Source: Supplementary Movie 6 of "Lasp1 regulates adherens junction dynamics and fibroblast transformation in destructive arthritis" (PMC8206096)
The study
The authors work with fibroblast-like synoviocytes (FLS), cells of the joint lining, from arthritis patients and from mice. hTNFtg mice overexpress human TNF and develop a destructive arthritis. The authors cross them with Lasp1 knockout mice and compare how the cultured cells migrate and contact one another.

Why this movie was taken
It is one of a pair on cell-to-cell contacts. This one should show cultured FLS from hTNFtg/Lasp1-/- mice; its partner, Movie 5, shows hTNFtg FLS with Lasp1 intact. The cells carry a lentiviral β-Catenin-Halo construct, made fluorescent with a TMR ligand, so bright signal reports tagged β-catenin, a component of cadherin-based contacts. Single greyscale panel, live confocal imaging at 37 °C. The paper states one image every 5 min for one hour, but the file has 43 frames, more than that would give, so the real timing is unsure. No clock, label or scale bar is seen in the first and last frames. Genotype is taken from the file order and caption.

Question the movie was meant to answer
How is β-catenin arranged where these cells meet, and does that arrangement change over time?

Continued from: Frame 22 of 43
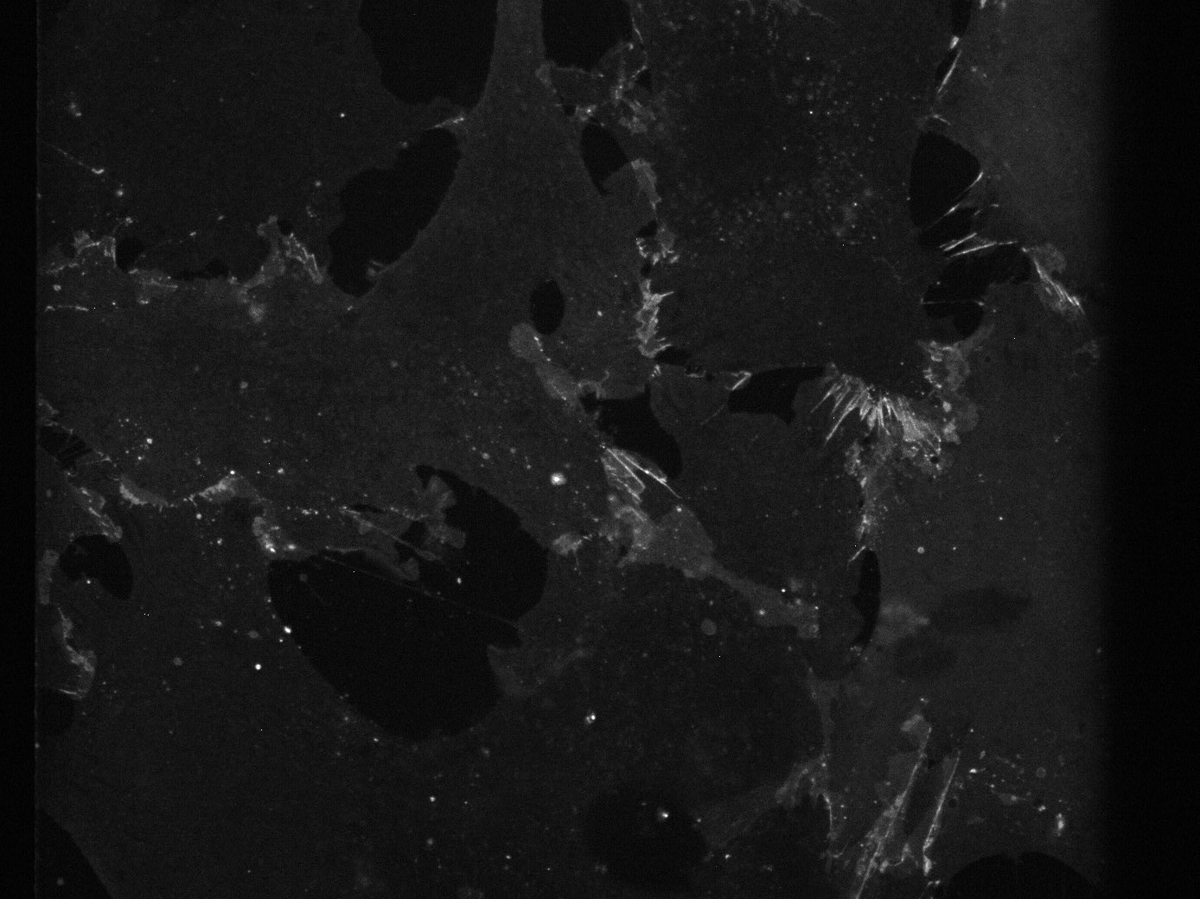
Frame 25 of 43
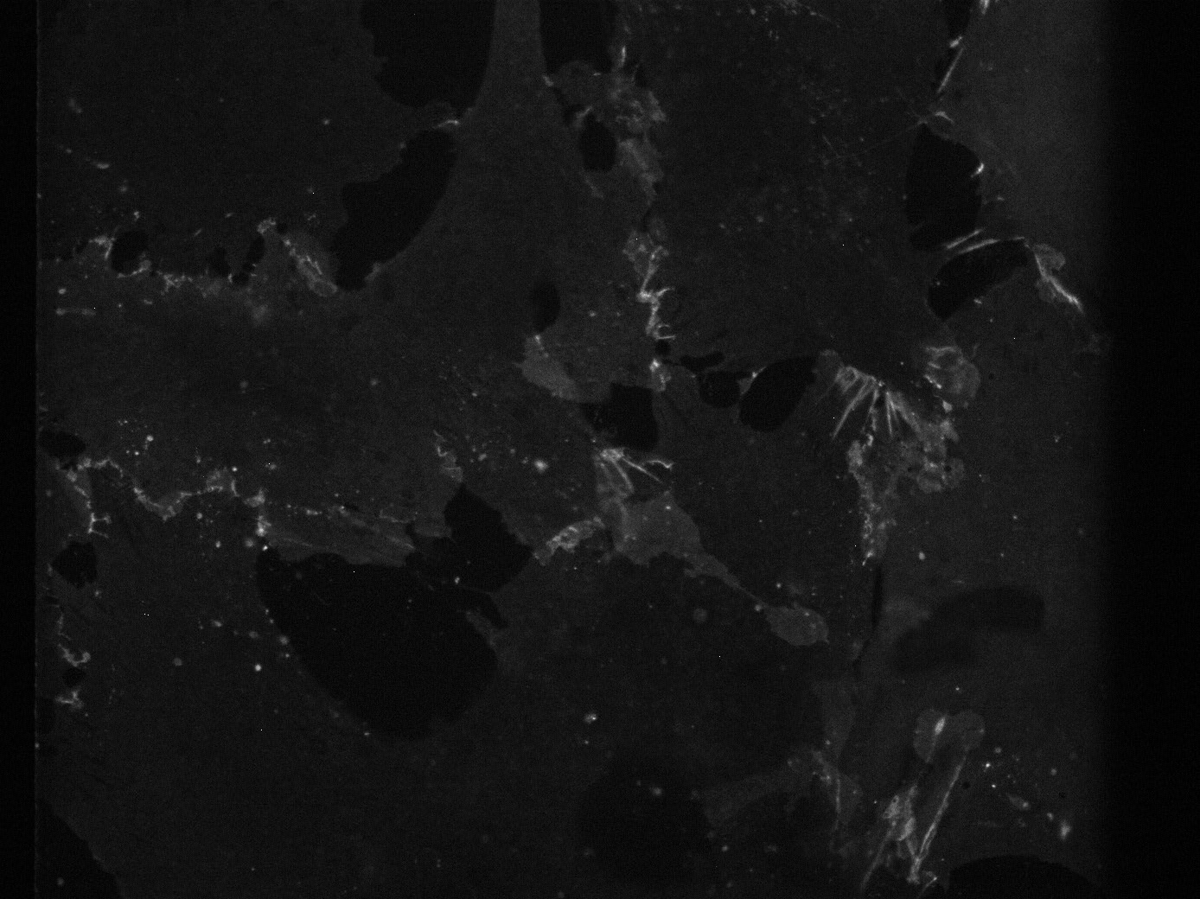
The synoviocytes now relax or lose some streak-like contacts, so calling streaks the more durable element was too general. In the central overlap, the long straight β-catenin streak bends, then kinks, as if the actin pull aligning it had slackened. The sheet beyond it pinches into a thin neck with a rounded end, probably a lamella withdrawing unevenly.

In the upper ladder, the thin tether across the lower gap goes first and streaks across the upper gap follow. The survivors gather into one arched band between two smoother openings, probably because fewer adhesions now carry the load. The fan at the three-cell meeting point keeps its long streaks, while the opening beside it is divided into rounded holes by lamellar bridges.

Elsewhere, contact is regained: the slit below the fan closes to a fine line, and lamellae narrow the large opening. In the lower right, a two-lobed lamella spreads around a persistent streak, suggesting that existing adhesions can support new overlap. The dark patch in the lower cell keeps growing.

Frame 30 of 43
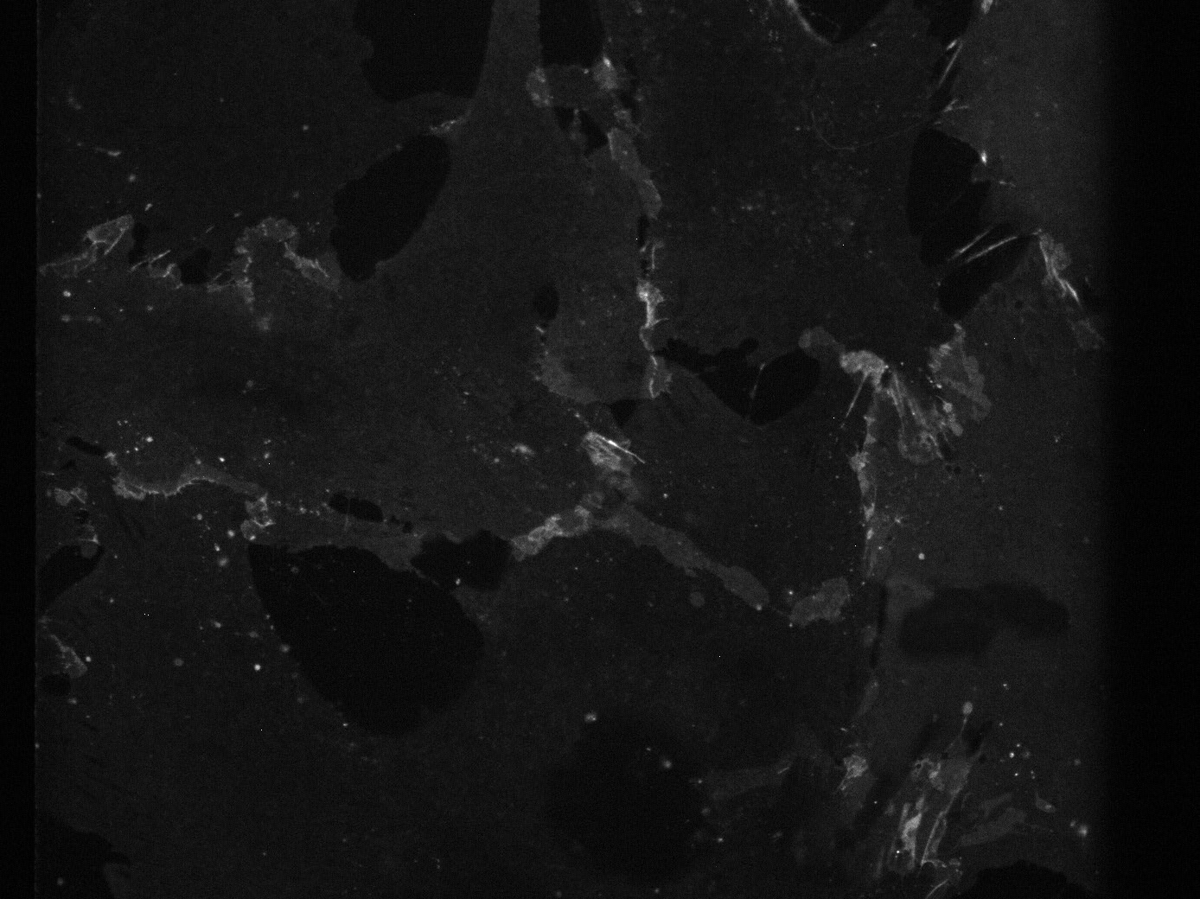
The synoviocytes are narrowing broad overlaps into slimmer borders while opening and closing gaps elsewhere. The central overlap shrinks stepwise into a ribbon, probably as the overlying lamella withdraws. Its fanned β-catenin streaks gather into a compact bundle with one straight, bright member, so the slackening I inferred was brief or local. The central seam loses its side spurs and straightens again, suggesting a reversible, load-dependent form. Just below it, a lamella first thins, then spreads and nearly closes the opening.

At the three-cell meeting point, part of the fan condenses into a dense patch. Beside it, the lamellar bridges give way early and the holes merge. The upper ladder's arched band separates into straight tethers across joined openings, consistent with stretching. Above it, only a few slender streaks hold the border, and in the last frame a new opening appears at the upper central cell's far margin.

In the lower right, the two-lobed lamella is lost within about two frames, so its streak did not stabilise that overlap. The dark patch in the lower cell grows by more than half. It is as dark as the bare openings, whereas the probable nuclei in this layer are only dimmer than their cytoplasm, so it is probably not a nucleus. Either a hole is opening in the layer or the cell's underside is lifting out of focus.

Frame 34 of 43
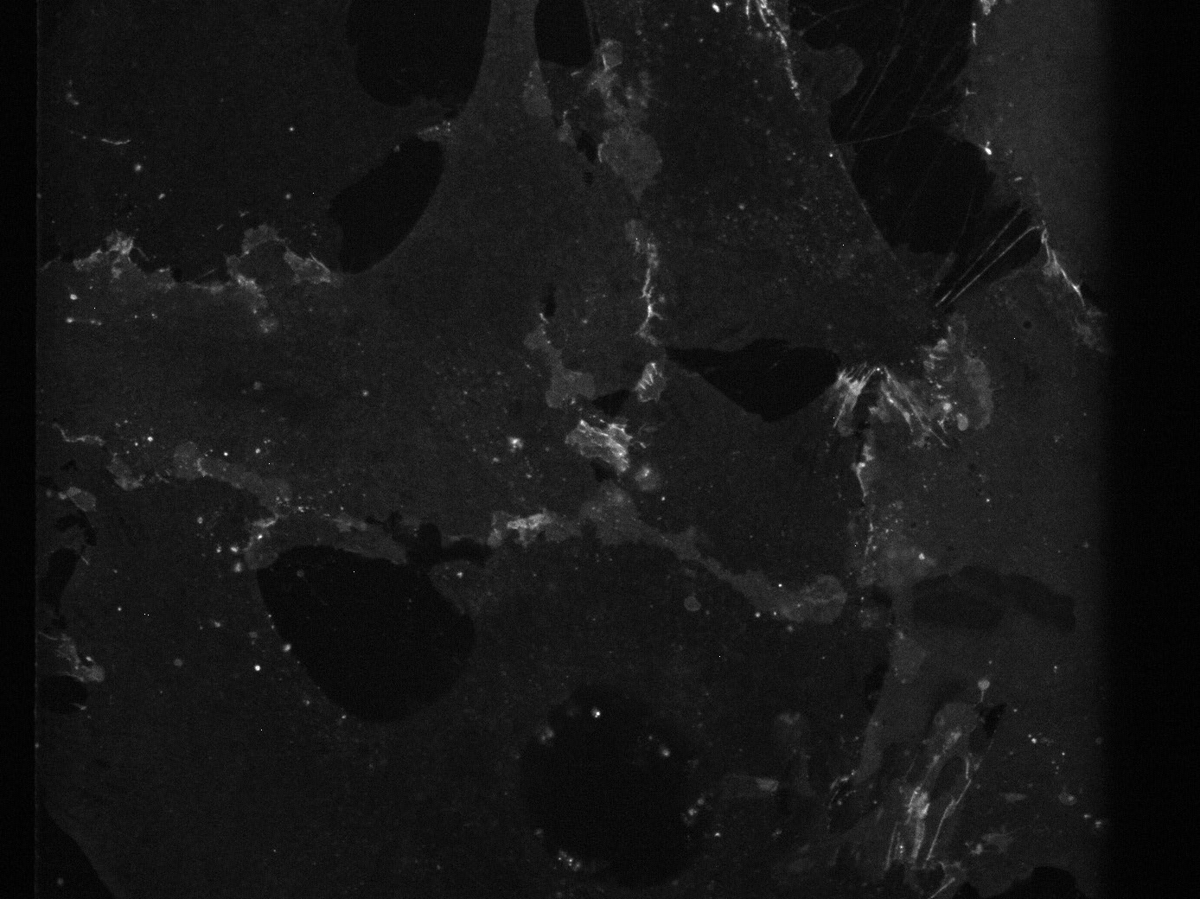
The upper central synoviocyte loses most of its contact with its right-hand neighbour. Within the first frame interval the stretch above the right-hand oval opening, held by only a few slender streaks, opens into a wide gap, and over the next frames the free edge draws into a smooth inward curve. Fine strands left across the gap look like retraction fibres. This fits failure of the weakest part of the border followed by contractile recoil. The upper ladder is not what fails: its long β-catenin-positive tethers still join the cells at the gap's lower corner. Within about two intervals a lamella enters the gap and rounds up, so that edge can still protrude.

At the three-cell meeting point, the dense patch was temporary: it resolves into streaks splayed on both sides of an arch, probably because the remaining adhesions bear more load. The adjacent opening becomes smooth-edged. Meanwhile, the overlap beneath the central seam shrinks to a strip, the straight central streak gives way to a meshlike patch, and two overlaps along the lower border join.

The lower cell's dark patch enlarges by about a quarter while the large opening beside it shrinks. Puncta brighten in several cells, so a focus shift may contribute to their appearance.

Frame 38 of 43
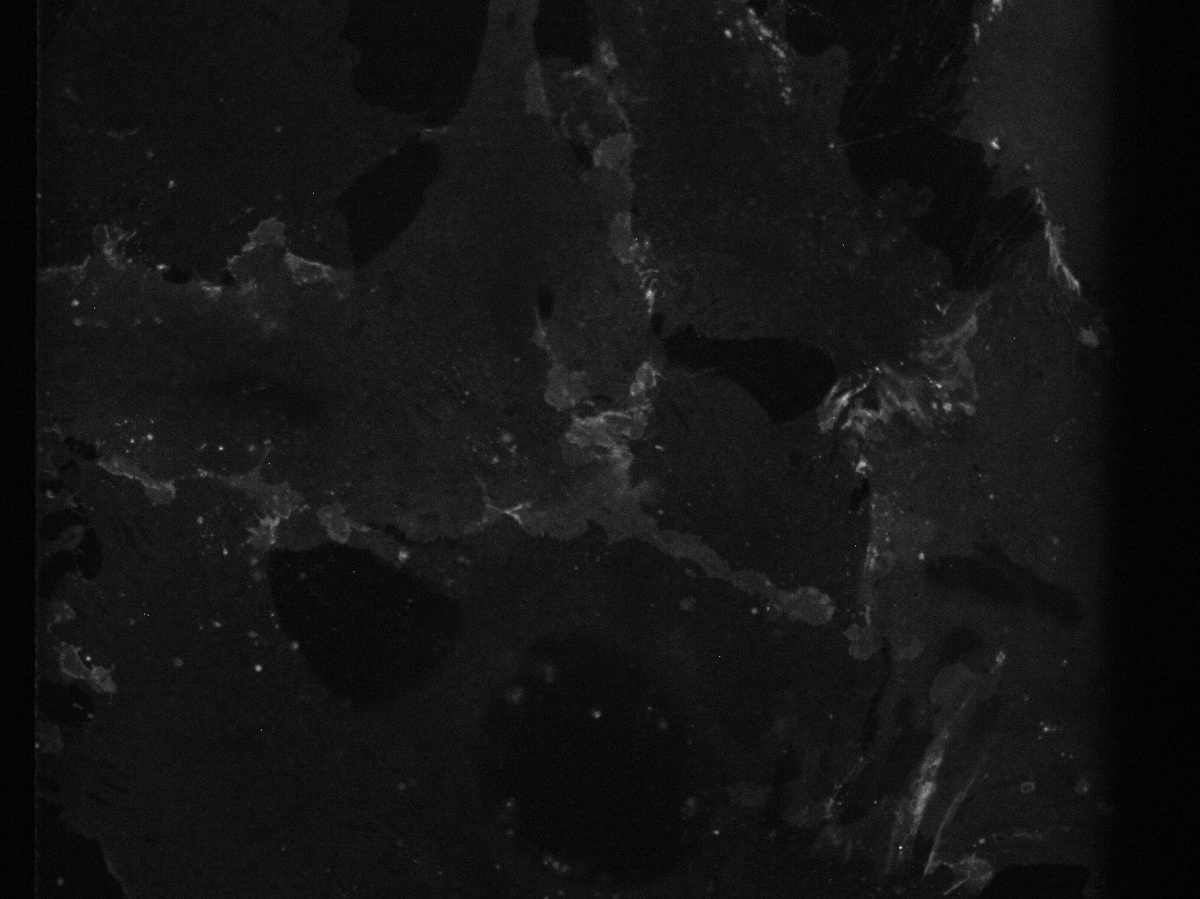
The synoviocytes complete one separation while consolidating contact elsewhere. Of the long β-catenin-positive tethers that still joined the upper central cell to its right-hand neighbour, most disappear within one frame interval and the last thin one in the next, and the gap deepens at that corner, consistent with those last contacts failing in turn. That cell's smooth recoiled edge then becomes lobed and spreads faintly into the gap, so protrusion resumes once the contact is gone. Many puncta dim together, so focus probably changed too.

Below the three-cell meeting point, fragmented β-catenin gathers into a straighter, more continuous line, although a small hole later opens along it. Further down, the pale overlap withdraws abruptly, exposing a slit that widens and then narrows.

In the centre, the small opening closes and the bundled streaks become a mesh continuous with the overlap below, while the seam above breaks into puncta beside a new overlap strip. Lower right, looped streaks are drawn into thicker, straighter bundles, probably by actin pulling the surviving adhesions into line.

The dark patch in the lower cell grows by another half, becoming larger than the large opening, and bright puncta collect along its soft rim. It expands most toward the centre of the layer.

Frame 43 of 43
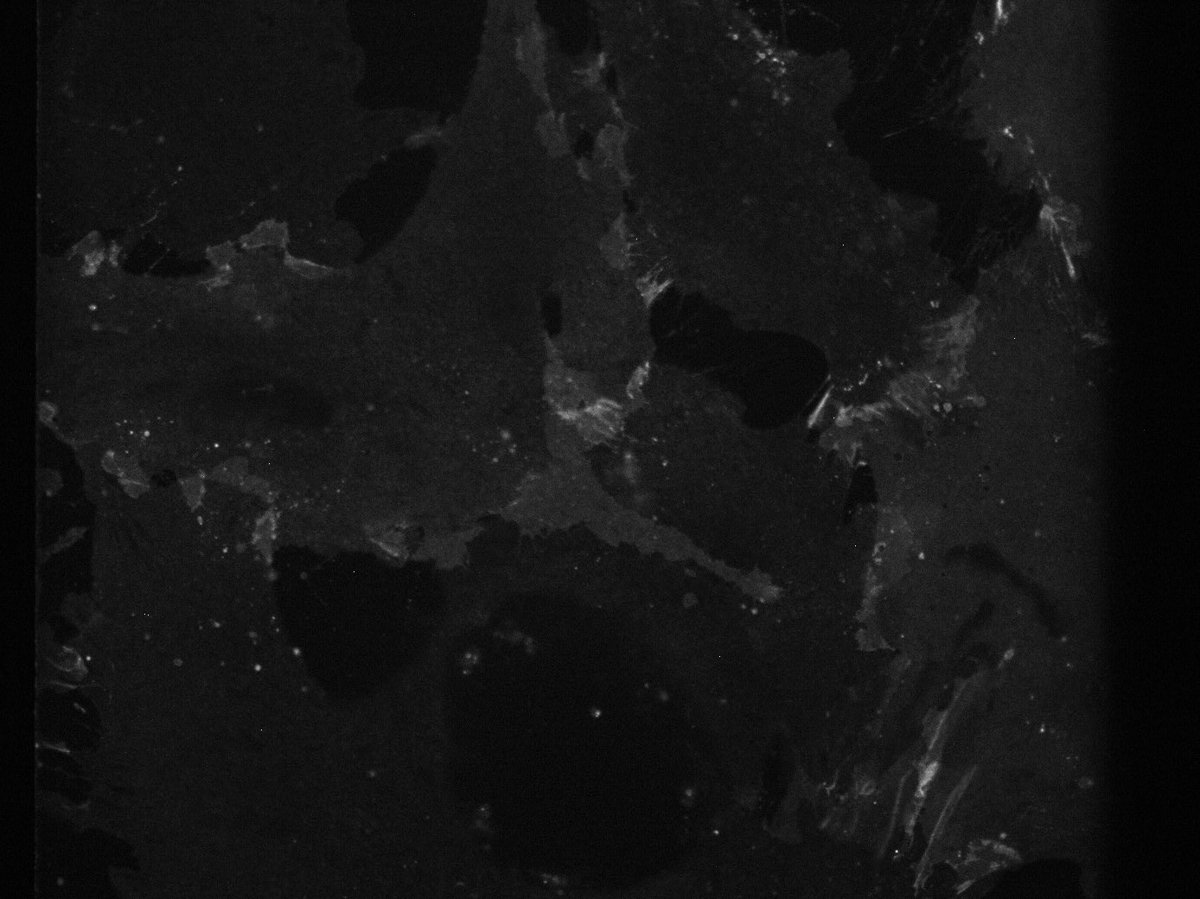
The synoviocytes keep exchanging streaked contacts for smooth overlaps, so the straighter line below the three-cell meeting point was not lasting consolidation. There, β-catenin spreads into a patchy overlap strip whose lower lobes retract, the hole above it widens, and the slit further down largely closes. At the meeting point, the splayed arch compacts, leaving a straight streak beside a broader sheet, probably as cadherin clusters merge or lose their actin alignment.

The adjacent opening extends toward the central seam and rounds up, with short parallel streaks at its corner, consistent with tension on the remaining adhesions. In the centre, the mesh resolves into streaks above a smooth overlap that loses its bright branched streak early, while its right arm steadily shortens. Holes in the upper left seam join, and the far-left gap enlarges.

The largest change is away from contacts: the lower cell's dark patch grows by half again, to about three times the area of the shrunken large opening. A widening hole and a lifted cell underside both remain possible.

Overall, β-catenin is patchy and continually remodelled, with neither form reliably permanent. Whether Lasp1 loss causes this requires comparison with Movie 5.

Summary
Synoviocytes join through cadherin clusters that β-catenin and α-catenin link to actin, as known from other work, so a contact's shape should reflect both adhesion and pull. Here the broad, nearly confluent cells rebuilt borders much faster than they moved. No clock is shown. At the stated 5 min interval, 43 frames would last about 3.5 h rather than one hour, so times are frame numbers.

By frame 7, a lower cell had let go and two central openings merged. Between frames 11 and 12, a lower-right margin recoiled, then re-spread by frames 16–18. From about frame 13 to frame 30, gaps grew in the upper ladder of β-catenin streaks, beneath the right-hand oval opening, until only tethers remained. Between frames 30 and 31 the border above that opening gave way, and the ladder's tethers were lost by frame 36. Meanwhile, advancing margins reduced the large central opening about fivefold (frames 7–43), while a dark patch in the lower cell grew about ninefold (frames 18–43). The central patch changed from overlap with streaks (frame 10) to a bundle (frame 30), then streaks above smooth overlap (frame 43).

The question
The movie partly answers it. β-catenin is patchy where these cells meet: it forms jagged seams, parallel or fanned streaks across the border, thin tethers over gaps, and diffuse sheets where lamellae probably overlap. Frames 1, 10 and 18 show these forms best. The arrangement clearly changes: the three-cell meeting point carries a fan in frame 10, a dense patch with streaks in frame 30, and a streak beside a broad sheet in frame 43. Neither form is reliably permanent. Movie 5, with Lasp1 intact, shows more regular fringes of radial streaks, including one that keeps its place throughout its 17 frames. Its contacts also remodel: one ladder of streaks stretches and collapses into thin threads. Remodelling and tethers are therefore not peculiar to Lasp1 loss; the less regular fringes may be, but this is one field each, with uncertain timing.

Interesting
First, streaks spanned growing gaps in the upper ladder and outlasted the failure of the border above it (frames 18–35). They may be the last load-bearing adhesions. I am fairly sure of the sequence, but not of tension, since similar streaks elsewhere reorganised without separation. Laser-cutting streaks, with F-actin and vinculin labels, would test this.

Second, the lower-right margin recoiled and re-spread within a few frames (12–18), and the upper central cell spread into its gap after separating (frames 32–38). Lost contact may release protrusion: in endothelium, a local fall in cadherin activates Rac and Arp2/3 and drives small overlapping lamellipodia (PMC7815704). I am confident of the re-spreading, but the signalling here is a guess. Rac biosensors and local contact cutting could test it.

Third, the soft-edged patch in the lower cell (frames 18, 30, 43) becomes as dark as bare substrate and much larger than the probable nuclei, and a separate dim oval in that cell is a better nuclear candidate in frames 18–32. It could be a hole widening in the layer or the cell's underside lifting out of focus. I am confident that it grows, but not of the cause. Z-stacks with membrane and DNA dyes would separate these.

